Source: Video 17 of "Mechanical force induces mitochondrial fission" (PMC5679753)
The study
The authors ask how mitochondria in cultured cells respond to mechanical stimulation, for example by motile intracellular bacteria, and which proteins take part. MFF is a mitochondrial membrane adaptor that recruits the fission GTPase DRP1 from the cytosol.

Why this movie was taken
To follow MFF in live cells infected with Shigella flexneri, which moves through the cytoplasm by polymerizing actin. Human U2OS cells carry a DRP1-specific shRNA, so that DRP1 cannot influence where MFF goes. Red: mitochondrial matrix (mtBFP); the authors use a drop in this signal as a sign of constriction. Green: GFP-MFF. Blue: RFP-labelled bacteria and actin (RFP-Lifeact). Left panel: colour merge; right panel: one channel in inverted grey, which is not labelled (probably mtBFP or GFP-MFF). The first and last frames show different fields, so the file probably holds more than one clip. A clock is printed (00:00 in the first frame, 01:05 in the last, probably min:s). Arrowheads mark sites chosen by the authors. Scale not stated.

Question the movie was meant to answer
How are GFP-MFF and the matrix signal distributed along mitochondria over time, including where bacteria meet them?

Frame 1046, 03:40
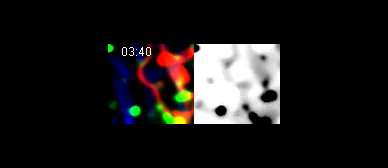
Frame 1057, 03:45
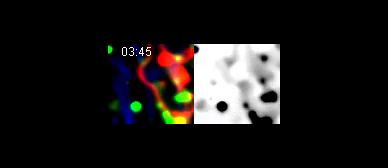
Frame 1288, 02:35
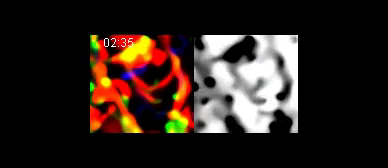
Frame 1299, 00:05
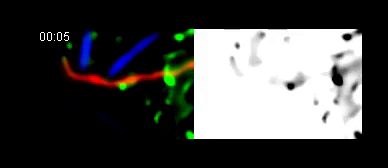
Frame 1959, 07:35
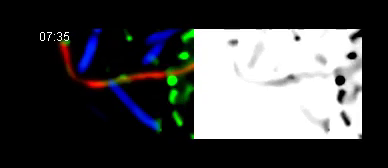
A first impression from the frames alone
An MFF bead moves off the tubule on a thin, matrix-free MFF thread, and a similar thread is seen minutes later. Seen: at 00:05 a compact bead sits against the tubule beside a diffuse MFF patch. By 00:25 it is farther away and a curved MFF-positive, mtBFP-free thread runs from the tubule to it. At 05:25 a similar thread with a dark tip leaves the same part of the tubule. The notes call this a bead that left, but the thread suggests a physical link. Known from other work: motors can pull thin tubules from mitochondria, and peroxisomes elongate into bead-and-tubule forms when DRP1 is low. Inference: this may be an outer-membrane tubule drawn out and not cut because DRP1 is low, or a tubulated peroxisome tethered to the mitochondrion. The two threads may be separate events.

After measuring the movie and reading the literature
Fleeting MFF threads: tether or passing specks unresolved
Two green thread-and-bead shapes really appear beside one mitochondrion, each at a single sampled time point, and the movie cannot tell a membrane thread pulled from the mitochondrion from a free MFF-labelled speck passing by.

What could not be tested comes first. The movie has no outer-membrane or peroxisome marker and no continuous imaging, so whether the thread is joined to the mitochondrion, and what it is made of, is unknown. The two indirect tests I ran did not settle it.

The picture itself is real. In 2 of 72 sampled frames of one clip, an MFF-positive, matrix-free protrusion touches the same long tubule: a curved strand ending in a bright bead at 00:25 and a shorter triangular one at 05:25. Matrix signal in them is 5.8 and 5.5 against 207 and 128 on the tubule. The story of one bead moving off on a thread is not confirmed. The bead at 00:05 is gone at 00:10; a small stub lies some 26 px away from the later bead along the tubule at 00:20; at 00:35 there is only a detached smear. Neither thread is present at the next sampled time.

The surroundings invite an ordinary reading. Beside the tubule I counted 74 free MFF objects in 72 frames, and their pattern changes quickly (frame-to-frame correlation 0.22, against 0.48 on the tubule). One of them crossing the tubule could look like a tether. But most are compact: only 4 of 74 are clearly elongated, one being the 00:25 thread itself. An attempt to show that contacts are no commoner than chance failed: the tubule hardly moves, so the two threads supply most of their own null. Without them, 1.07 contacts are expected and 2 are seen, which neither shows nor excludes a real link. Intensity measurements do not support motion blur either.

Peroxisomes are a plausible identity, since Mff resides on them and DRP1-depleted peroxisomes look like beads on a string. Video 18 gives weak support: free MFF puncta look OMM-negative in 146-164 of 230-247 by raw ratio, but only 77-83 once local surround is subtracted, in one cell.

The passages of the paper I read do not describe side threads, and Fig 5 and its supplement do not show this clip. Its matrix-free MFF sections lie in line with mitochondria and last minutes. Matrix-free outer-membrane tubules pulled from mitochondria are already published. I put a passing free body at about 55%, a pulled outer-membrane tubule at 25%, a tethered peroxisome at 15% and artefact at 5%. Imaging at about one frame per second with both markers would decide.

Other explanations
1) Outer-membrane tubule or mitochondrial vesicle drawn out and not cut: about 25%. For: matrix-free; a stub at 00:20 precedes the 00:25 thread; matrix-free OMM tubules are known in COS-7 (PMC10998583); many free MFF puncta in Video 18 may carry OMM marker. Against: gone at the next sampled time, though fast retraction is possible; stub and bead positions are 26 px apart; no OMM marker in this movie.
2) Tubulated peroxisome truly tethered to the mitochondrion: about 15%. For: MFF on both organelles and dynamic peroxisomal protrusions are known. Against: no dwell time; no peroxisome marker.
3) Imaging or processing artefact alone: about 5%. For: bacteria bleed faintly into the MFF panel; ndsafir denoising used when applicable. Against: threads lie away from rods, appear in both panels, 26-210 grey levels over clean background.

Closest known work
Nearest: PMC10998583 (opened): thin tubules protrude from COS-7 mitochondria, 18.95% of spontaneous ones matrix-free, then cut with DRP1/MFF. Same: matrix-free thread. Differs: OMM marker proves membrane. Left as new would be only an uncut, MFF-coated version in DRP1-low cells, which is not shown here.
PMC3798195 (opened): Mff on peroxisomes, including elongated ones in DLP1-mutant CHO cells; fixed cells, no mitochondrial link.
PMC7262603 (opened): bead-and-tubule peroxisomes in MFF-deficient fibroblasts; describes DRP1-depleted ones as beads on a string.
PMC10215794 (opened): review of peroxisomal and mitochondrial protrusions and MIRO/DRP1/MFF-dependent vesicle formation.
PMC7478960 (not opened, abstract): KIF5B-driven mitochondrial tubulation.
PMC4713473 (not opened, abstract): Arabidopsis matrix-free OMM protrusions and vesicles; vesicles also in drp3a drp3b mutants.

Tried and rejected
Tracking the bead 00:05 to 00:25: positions do not link. Time-shuffled chance test: first read as no excess (2 against 2.52); withdrawn, because the two events dominate their own null; corrected 1.07, undecided. Shifted-line version (0-4) partly recounts the same objects. OMM-negativity of free puncta: not robust to local background. Motion blur by conserved integrated intensity: does not support it (10,814 at 00:25, 15,910 at 00:35, median free object 2,384; area and peak correlate +0.36, where blur predicts a fall). Splices or repeats: pauses only at arrowhead stills, not at the threads. Other Video 17 clips, samples of clips 1-3 and one later: no clear repeat; the rest not searched closely.

